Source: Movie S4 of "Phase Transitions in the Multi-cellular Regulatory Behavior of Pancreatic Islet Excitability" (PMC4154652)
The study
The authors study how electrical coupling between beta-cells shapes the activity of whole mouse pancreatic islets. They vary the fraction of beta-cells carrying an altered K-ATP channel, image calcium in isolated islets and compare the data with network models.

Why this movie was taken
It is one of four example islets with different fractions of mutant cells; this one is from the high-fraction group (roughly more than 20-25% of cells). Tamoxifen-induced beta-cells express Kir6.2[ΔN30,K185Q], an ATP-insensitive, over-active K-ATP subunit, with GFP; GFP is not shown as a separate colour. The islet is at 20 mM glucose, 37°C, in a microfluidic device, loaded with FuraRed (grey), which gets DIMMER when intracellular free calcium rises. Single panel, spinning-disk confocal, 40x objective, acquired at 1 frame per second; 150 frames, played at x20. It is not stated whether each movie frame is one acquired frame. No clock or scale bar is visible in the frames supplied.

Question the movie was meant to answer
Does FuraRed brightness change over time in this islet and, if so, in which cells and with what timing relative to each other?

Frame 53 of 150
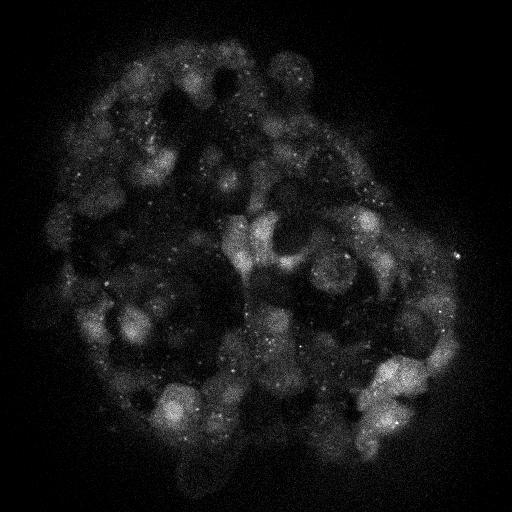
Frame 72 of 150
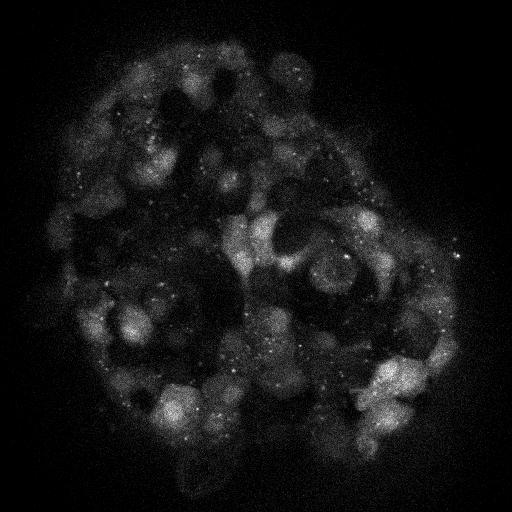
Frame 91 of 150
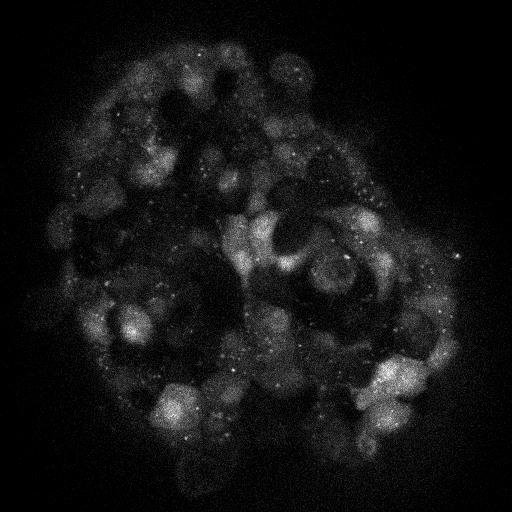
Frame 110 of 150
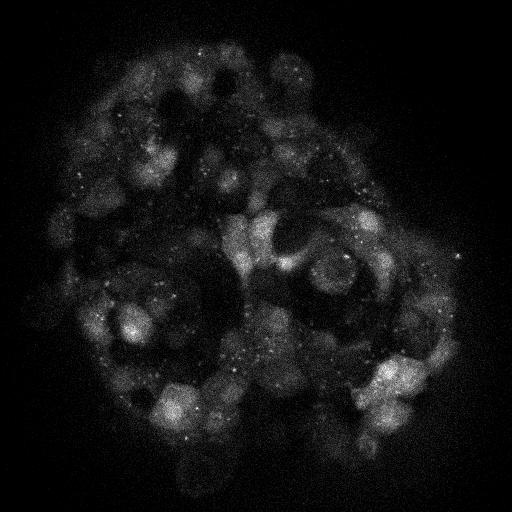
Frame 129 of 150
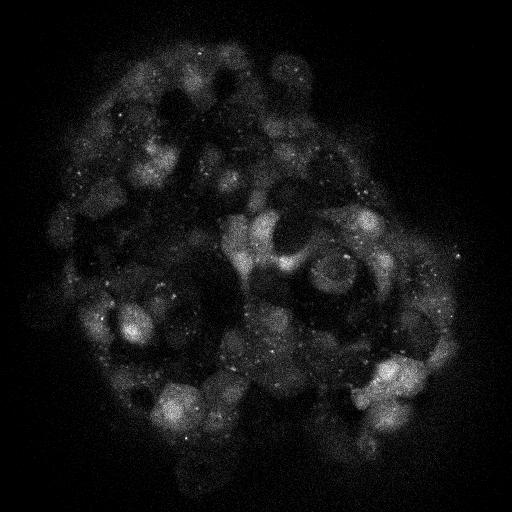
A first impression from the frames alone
A local group fires repeatedly, but its lead cell and spread direction change. Notes: at frame 53 a rim cell and tissue behind the polygonal cell dim first, and cells on the other side follow at 54. At frame 90 the tissue behind leads and both sides follow at 91. At frame 136 the far-side cells and the tissue behind lead, and the former leader follows at 137. A reversal of order within one small group argues against a fixed pacemaker. Inference: the cells rest near threshold under a load from mutant K-ATP current, and whichever fluctuates first recruits the others through gap junctions. A released messenger or a common input is an alternative. With one-frame lags the order is only coarsely resolved.

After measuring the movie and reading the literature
A small islet cell group fires in varying order
In one mouse islet mostly silenced by an over-active potassium channel, a small patch of cells had three joint calcium spikes in which left and right sides swapped order, but the tissue between them was among the first all three times, so a fixed starting point is not ruled out.

The evidence against a fixed pacemaker is weaker than the title suggests. The dim tissue behind the large polygonal cell is in the earliest frame in three of three events: tied with the left at 53, alone at 90, tied with the right at 136. Filters built from other events confirm it at 90 and find nothing a frame earlier in any event. A constant initiator there, or just out of plane, that spreads whichever way neighbours are ready explains everything seen.

What is real is the changing pattern. This islet is mostly silent at high glucose, yet a patch near the lower-left rim fires together three times in 150 frames. The dimming, a calcium rise, follows cell outlines; the polygonal cell and control regions stay flat and drift is negligible. In the first event the left cell dims at 53 and has nearly recovered when the right side dims at 54. In the third, the right side dims by up to half at 136 while the left is flat until 137. In the second, left and lower right fire together at 91 and the right core stays silent. So left and right swap order across two of three events, and eight, four and nine of nine regions take part.

The cause is untested. Coupled cells near threshold under a mutant K-ATP load is plausible, but the mutant cells cannot be identified, coupling was not blocked, and the frame interval is uncertain: the control period of 12 frames and roughly 100 s in the figure disagree with one second per frame if they show the same activity. With slow frames, a diffusible messenger becomes more plausible.

Other movies help only a little. The control islet keeps a stable order (r=0.77-0.84) but the pre-critical islet does not (r=0.23-0.42), and the latter may be noise. The critical islet has one suggestive reversal among six flagged pairs. Each condition is one islet.

The source paper reports sporadic activity in small clusters and outlines it for this islet; searching its text found no firing order. Changing wave leaders are known in normal islets (PMC11820133; PMC10027448), and noise in this mutant has been modelled (PMC5040430). What remains new is one cluster, three events, in a mutant-silenced islet: a small new case of a known kind. Fast volumetric imaging with GFP and gap-junction block would decide whether the tissue behind always starts the event.

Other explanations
1) Constant initiator at, above or below B, with variable spread. For: B first or tied in 3 of 3, alone at 90. Against: only tied at 53 and 136; no earlier signal in B. About 40% (inside the best explanation).
2) Truly moving initiator. For: left-first at 53, right-first at 136. Against: B never later than either. About 25% (inside the best explanation).
3) Diffusible messenger or common input, including delta or alpha cells. For: rim site; frame interval may be several seconds. Against: adjacent polygonal cell silent, patchy membership; both also fit unequal receptors. About 25%.
4) Independent cells coinciding. For: lone spikes elsewhere. Against: p=0.007 (optimistic), contiguity. About 7%.
5) Motion, focus, lamp or codec artefact. Against: drift under 1 px, silent neighbours, changes of 10-50 SD confined to cells. About 3%.
Sampling: one-frame resolution could create or hide the ties involving B; it does not explain the left/right swap, since L has recovered to -5% when the right fires at 54 and is flat at 136.

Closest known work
Nearest: PMC11820133 (opened): healthy mouse islets in 3-D; wave leaders change identity as the wave axis rotates between oscillations. Same: changing leader and direction. Differs: whole-islet waves, no mutant channel. Left as new: only the setting, a residual cluster in a mutant-silenced islet.
PMC10027448 (opened): initiators less persistent than hubs, order more stable at 12 than 8 mM glucose; only waves with over 45% of cells.
PMC5040430 (opened): same channel and group, modelled channel noise and coupling; passages read give average activity, not order.
PMC5743929 (opened): waves from dynamic, confined excitable regions with variable reach, wild-type slices.

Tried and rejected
B one frame earlier in any event: no. Amplitude rising with number recruited: stated in my first draft, contradicted by L (-22% with 8 regions, -35% with 4) and dropped. S1 stability from overlapping windows redone without overlap and kept. Order becoming less stable with mutant load: S2 r=0.23-0.42 points that way but has smaller oscillations and no noise control, so not claimed. Time calibration by matching Fig 2B-IV: correlations 0.38-0.77 among the top fits at many intervals, inconclusive; no speed given. Literature searches found no firing order inside a residual cluster of such islets.

